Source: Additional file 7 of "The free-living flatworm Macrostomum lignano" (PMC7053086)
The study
A review introducing M. lignano, a small marine flatworm 1-2 mm long and a simultaneous hermaphrodite, as a laboratory animal. It covers the worm's biology, the questions it is used for and the available methods. The general anatomy given includes a blind-ending rod-shaped gut, a sclerotised copulatory organ in the tail plate, female and male genital openings, and about 130 adhesive organs on the ventral side of the tail plate.

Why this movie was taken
It illustrates live imaging. One panel shows the tail region of a living worm in transmitted light, with no fluorescent marker mentioned. The paper says worms can be immobilised with MgCl2 as an anaesthetic and by squeeze preparation, but does not say what was done here. The line, age, optics, frame interval and scale are not given, and no clock or scale bar is visible in the two frames seen. The focal plane appears to differ between the first and last frames, so changes may reflect focusing rather than time.

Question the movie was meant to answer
Which anatomical structures, and what movement if any, can be made out inside the tail region of an intact living worm?

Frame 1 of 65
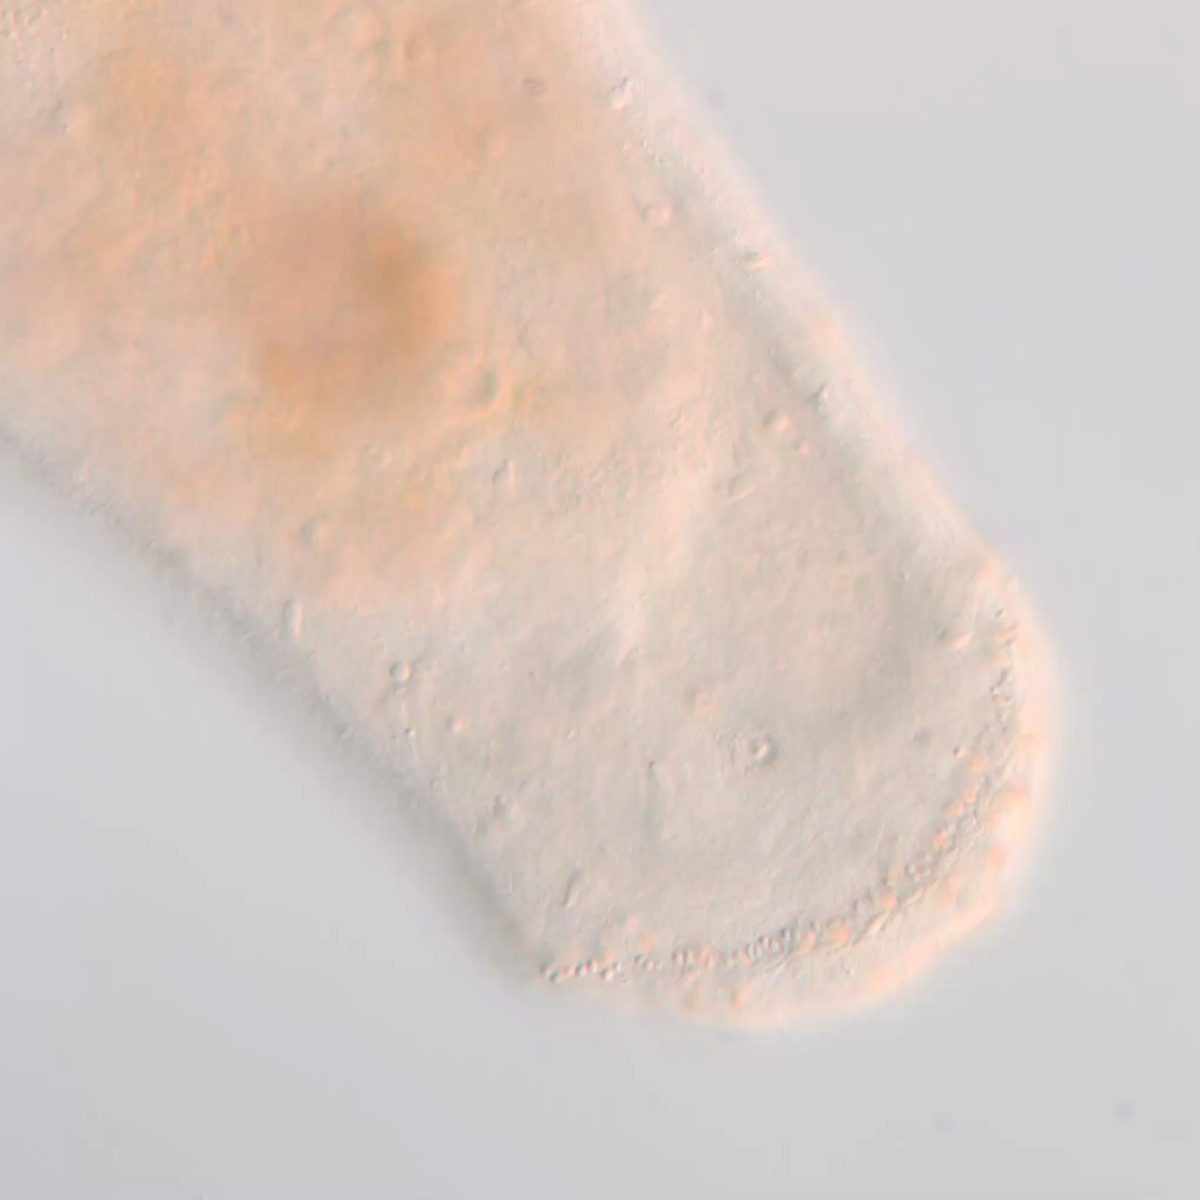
The worm's tail plate is both its holdfast and its male copulatory region, and here the holdfast is the part on show. A row of small refractile bodies curves just inside the posterior rim, where the ventral adhesive organs lie, so the focus is probably near the ventral surface. In other work on this species, each organ combines an adhesive gland cell, a releasing gland cell and an anchor cell whose stiffened microvilli surround the gland outlets, letting the worm attach and let go quickly. A ciliated epidermis covers the body, and its cilia normally drive gliding.

Further forward, the dense, blurred mass is probably gut or gut contents lying deeper than the focal plane, while the tail plate behind it is much clearer. Small oval and rod-shaped bodies near the surface could be rhabdites (secretory rods) or vacuoles. A small ring near the tail midline might be the male genital opening, but one frame cannot settle that. The sclerotised stylet and stored sperm cannot be identified at this depth.

Unlabelled, contrast comes from refraction and absorption. The tail is intact, broad and extended; the movie asks which deeper organs become resolvable and whether anything moves, which a single frame cannot show.

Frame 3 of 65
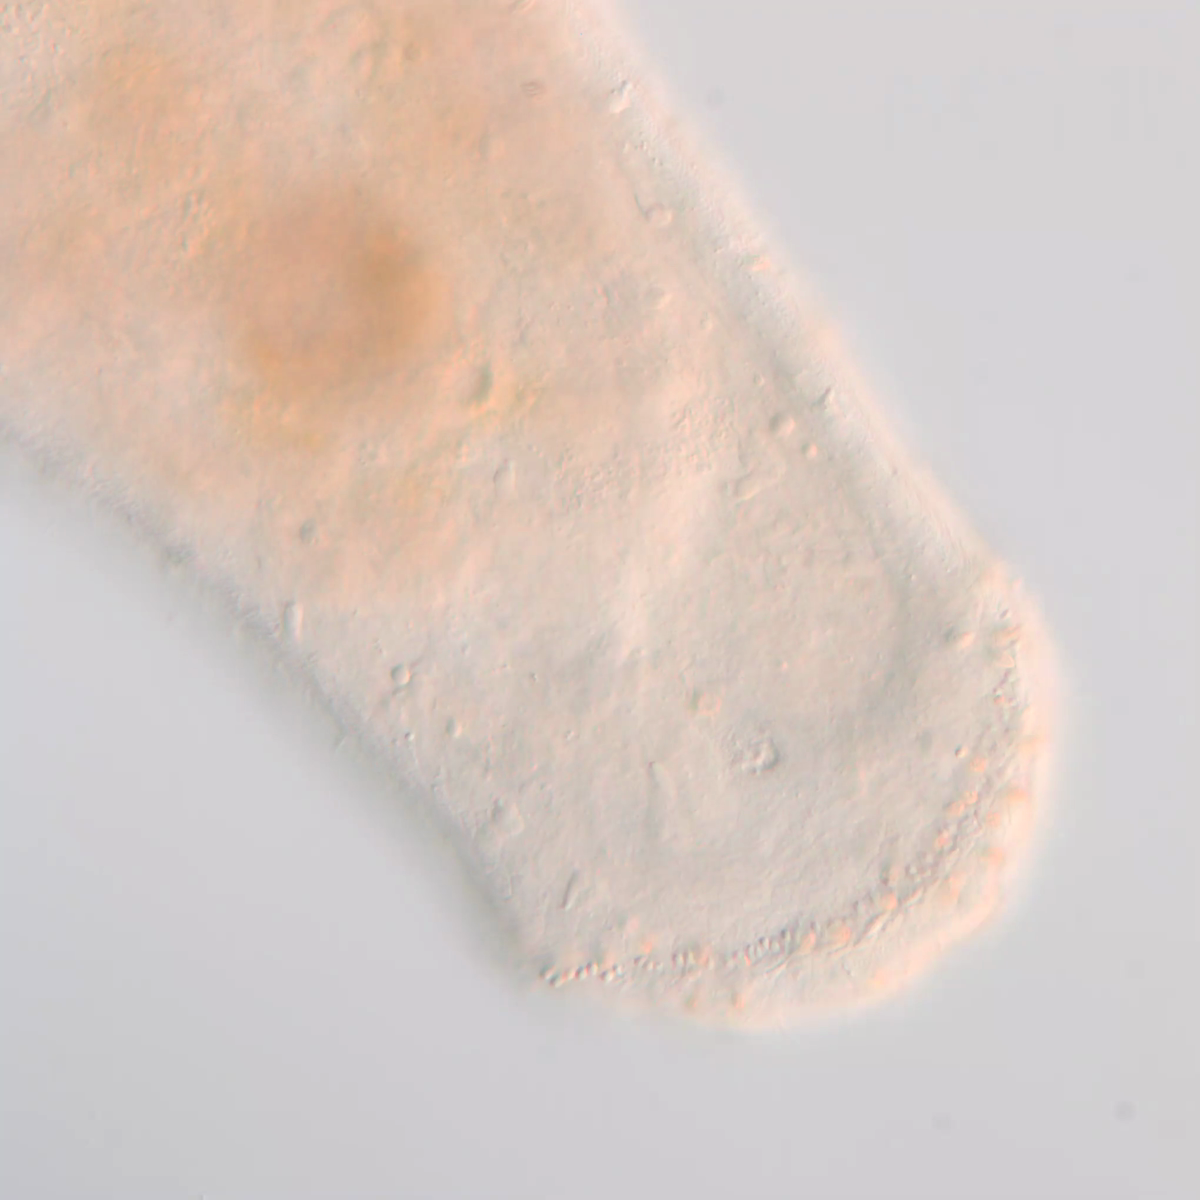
The worm's hind end probably lengthens and narrows very slightly. The tail corners and their adhesive organs edge backward while gut tissue near the dense mass edges forward, and the forward flank opposite the pale, smooth side of the tail draws inward. Displacements in opposite directions fit a small body-wall muscle adjustment better than drift, although the tissue is still so blurred that focus could contribute. Neither attachment nor contraction is directly shown.

The dense gut-like mass seems to do something of its own: its darkest sector swings a few degrees around the centre while nearby tissue keeps its orientation. It may be turning, but it lies far out of focus.

The bright bead in the presumed genital ring has given way to an irregular cluster of granules. That loss is more likely a change in focal depth than an opening closing. A male pore, which in other work on this species is seen in the ventral focal plane (PMC2717932), remains possible, and so does a gland-cell cluster or vacuole. A fine fringe along the flank is probably epidermal cilia, but beating cannot be followed here. The stylet is not resolved.

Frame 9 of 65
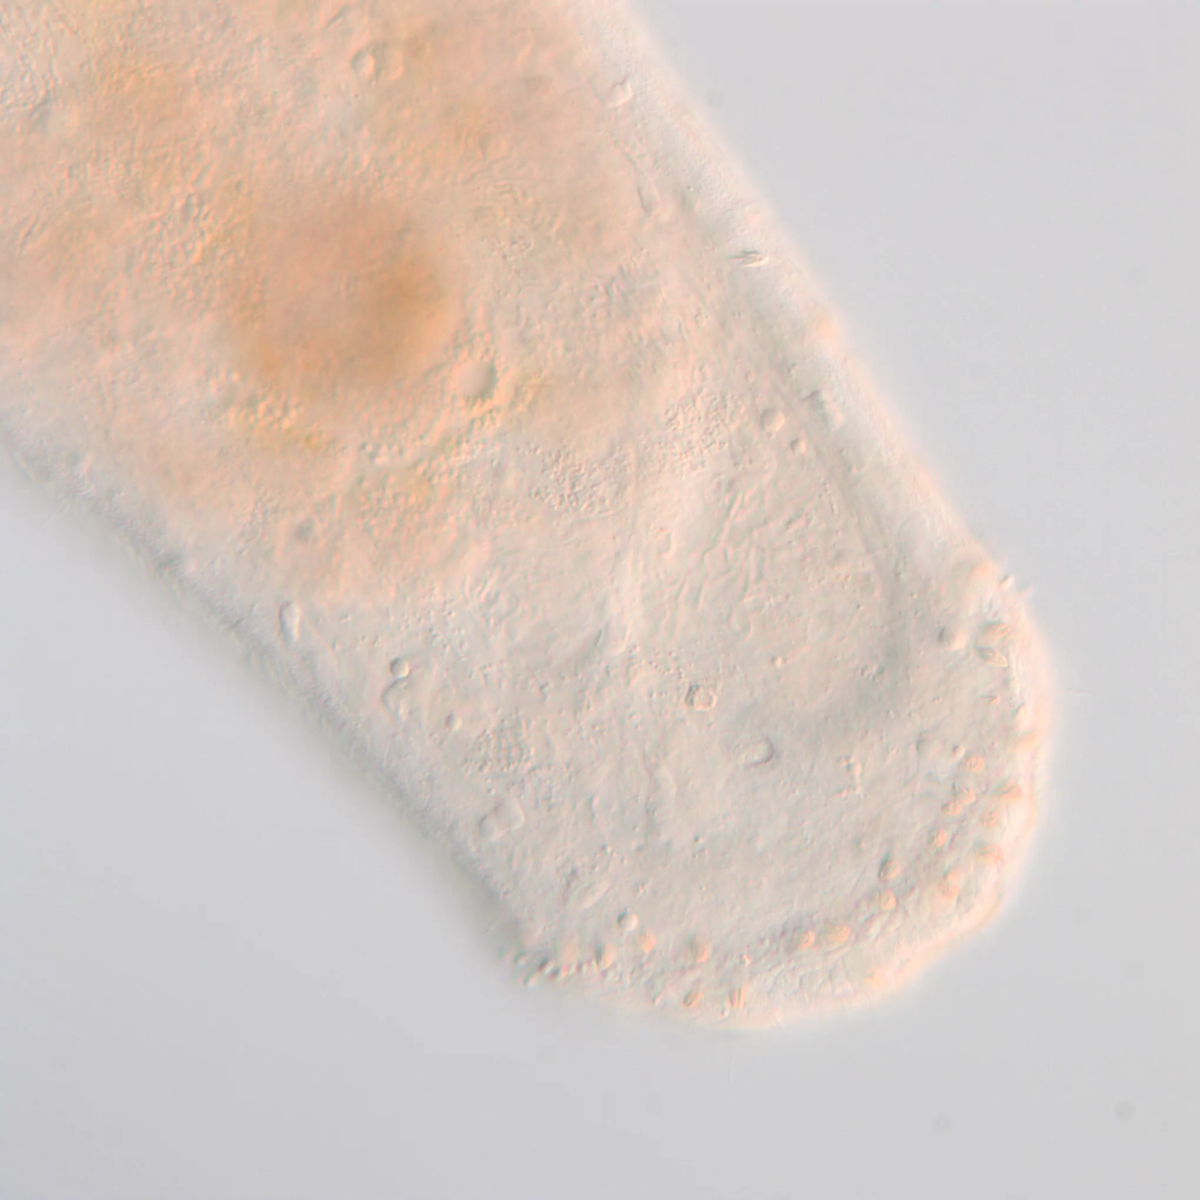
The worm's hind end slowly regains its shape while the focal plane probably moves past the ventral surface into the tissue beneath. The tail corners creep forward and both trunk flanks ease outward, by only about a hundredth of the tail's width, so the slight stretch of the last interval is undone rather than held.

Along the rim, the fine serrated row of adhesive outlets gives way to larger, separate refractile bodies. Some are spindle-shaped with lengthwise stripes, so they are probably bundles of rhabdites, secretory rods that lie between epidermal cells over the tail plate (PMC2717932), rather than parts of the adhesive organs. Nothing is visibly secreted or detached.

Ahead of the tail plate, two granular patches sharpen on either side of a pale, faintly fibrous band. They are probably gland cells filled with secretory granules; in this species, glands serve both the female opening and the male copulatory apparatus. Beside the band, fine wavy outlines could be muscle fibres, gland necks or sperm; none shows its own movement.

The dense mass keeps turning: its dark sector has moved a further 15-20 degrees while the tissue around it has not rotated. That suits gut contents better than a fixed part of the body. The stylet remains unidentified.

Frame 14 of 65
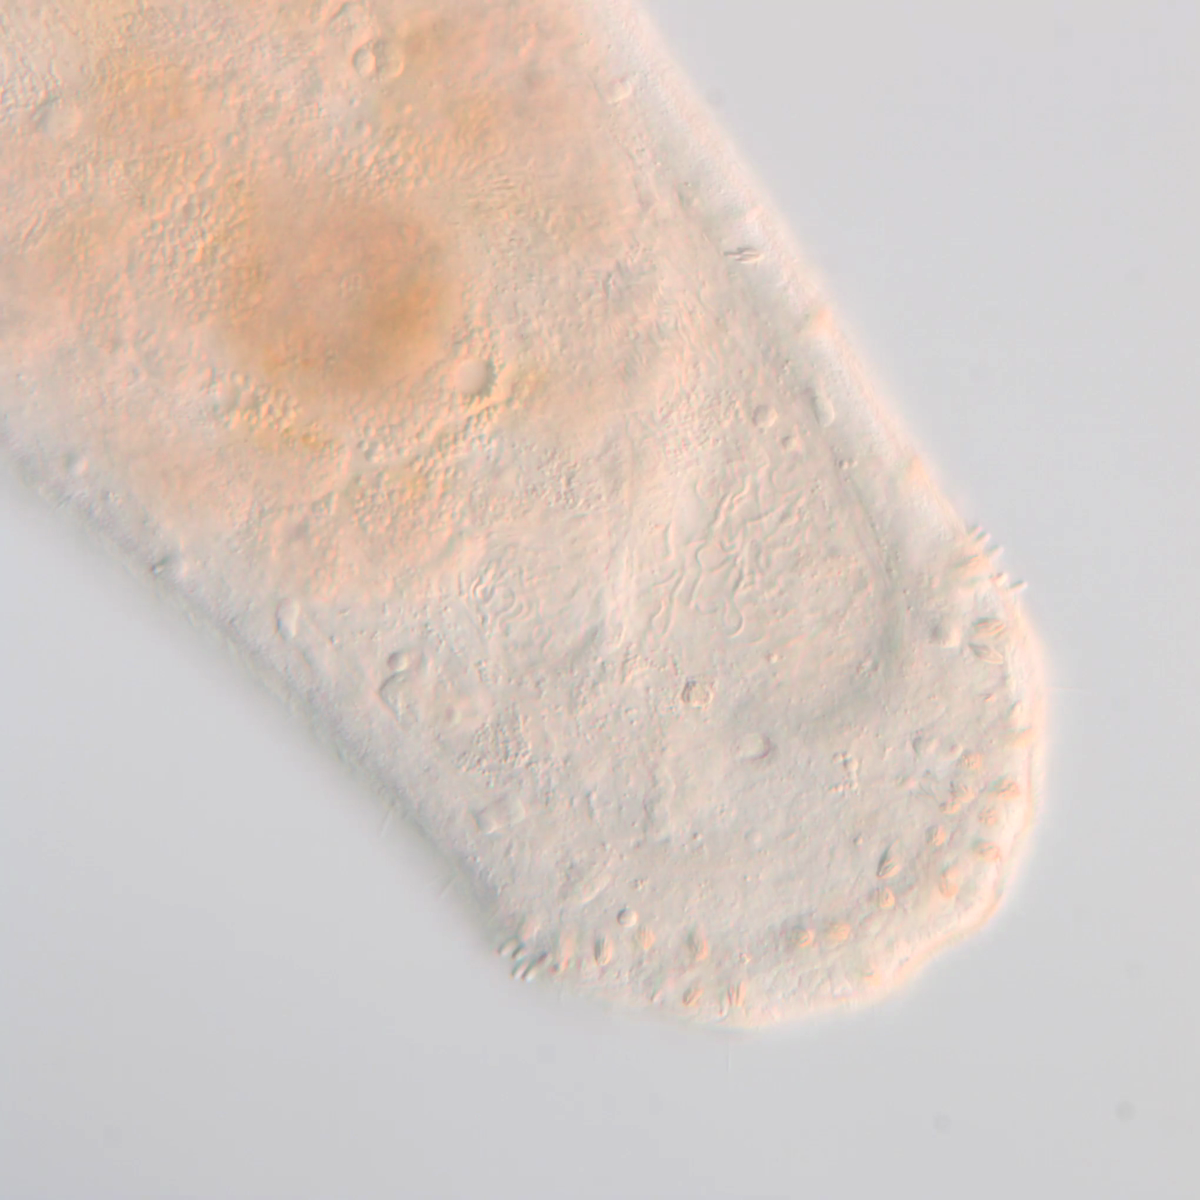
The reproductive region just ahead of the tail plate now shows tangled, thread-like elements on both sides of the pale band, densest on the side where the fine wavy outlines were first seen. Their loops and sharp bends argue against body-wall muscle, which runs in fairly straight strands. Sperm stored in the reproductive tract is the likelier reading, since this species has long, slender sperm; convoluted gland necks remain possible. The clearest bends stay put as the threads gain contrast, so no beating or transport is evident.

The adhesive organs at both corners of the tail plate resolve as short, finger-like papillae projecting past the margin, the shape expected of gland outlets inside a collar of anchor-cell microvilli. The striped, spindle-shaped bodies just inside the rim are probably rhabdite bundles. Because margin and gut tissue sharpen together, this fits deeper focus, not papillae being extended.

The tail continues to creep slightly forward as the hind end shortens. Within the gut tissue, the dense mass turns by roughly another 15 degrees in the same direction, its tail-facing side moving away from the thread-bearing flank, while the granules around it keep their places. A ball of food turned by gut cilia would behave this way.

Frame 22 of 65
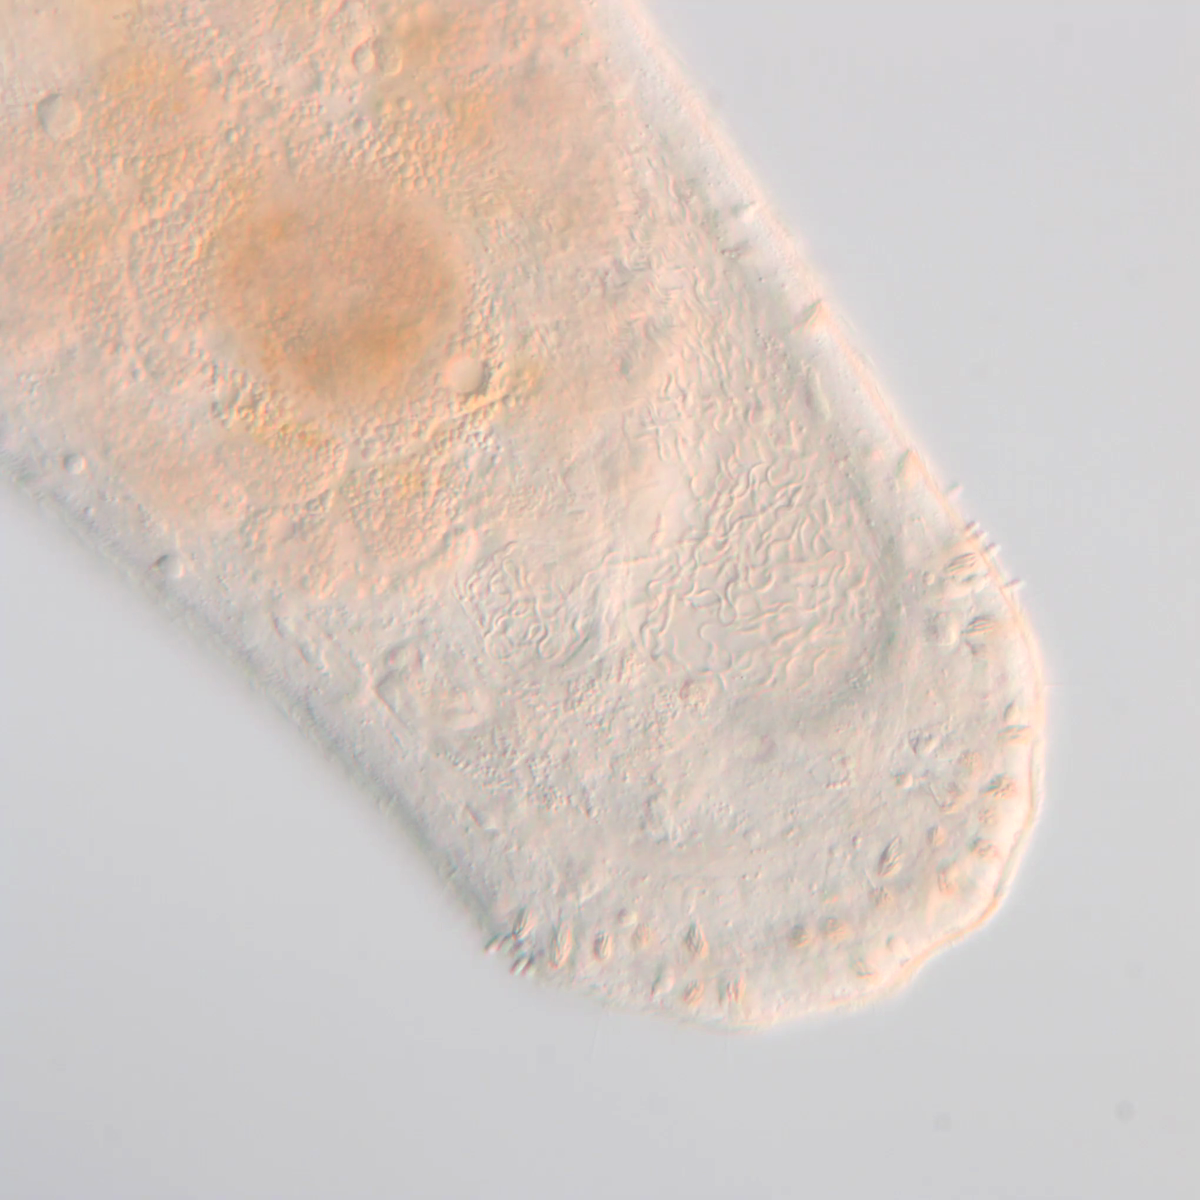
The reproductive region contains many more thread-like elements than the earlier focal plane showed. Beside the pale band they fill a large field with a rounded hind edge, while a smaller, compact tangle lies on the other side of the band, close to the midline. Their even thickness and close packing strengthen the sperm reading. Shorter wavy segments also run forward along the flank, so convoluted gland necks remain possible. Single hooks and loops hold their shape from frame to frame while new ones appear around them, with no swimming or transport, which favours deeper focus over sperm arriving.

The dense mass continues its steady turn, about 30 degrees in these eight steps, while the granular, probably digestive tissue around it stays fixed and the tail barely creeps. A food bolus free inside the gut lumen fits best; its rotation would probably be driven by cilia of the gut lining, which cannot themselves be seen.

The spindle-shaped bodies along the rim are clearly bundles of parallel rods, with the finger-like adhesive papillae standing separately at the corner. That supports rhabdites, packed as rods ready to be discharged as mucus; none visibly discharges. The stylet is still unresolved.

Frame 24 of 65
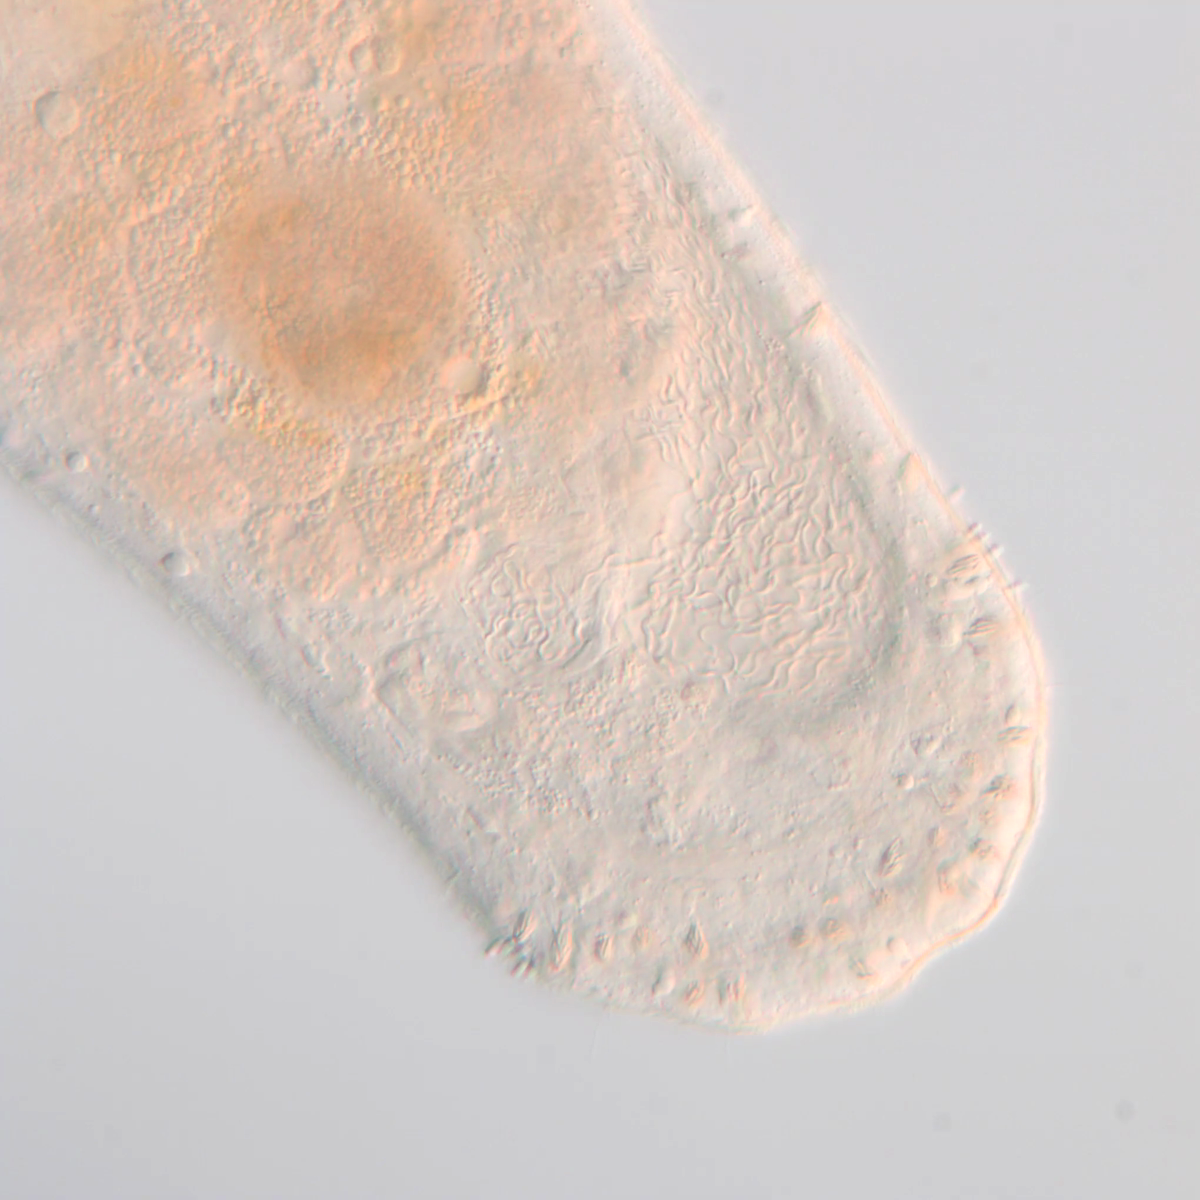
The sperm-like threads now form a more continuous tract, running from the large rounded field forward along the flank. A single wavy thread also passes in front of the pale band from this field to the compact tangle on the other side, so the two may be joined by a narrow passage. In this species a false seminal vesicle, the true seminal vesicle and the granule vesicle are joined in series to the stylet (PMC2717932). The large field and the compact tangle could be the first two of these, though a swollen sperm duct remains possible. No sperm can be followed moving along the tract.

The trunk is just beginning to narrow: the forward flank opposite the sperm tract draws inward and the tail margin starts to edge backward. This could be the start of a body-wall contraction.

The dense mass turns another 8 degrees or so. A faint pale patch lies close to the centre of that rotation, where any feature would appear to stay in place, so it is no sign of a nucleus. Turning food in the gut remains the simpler reading.

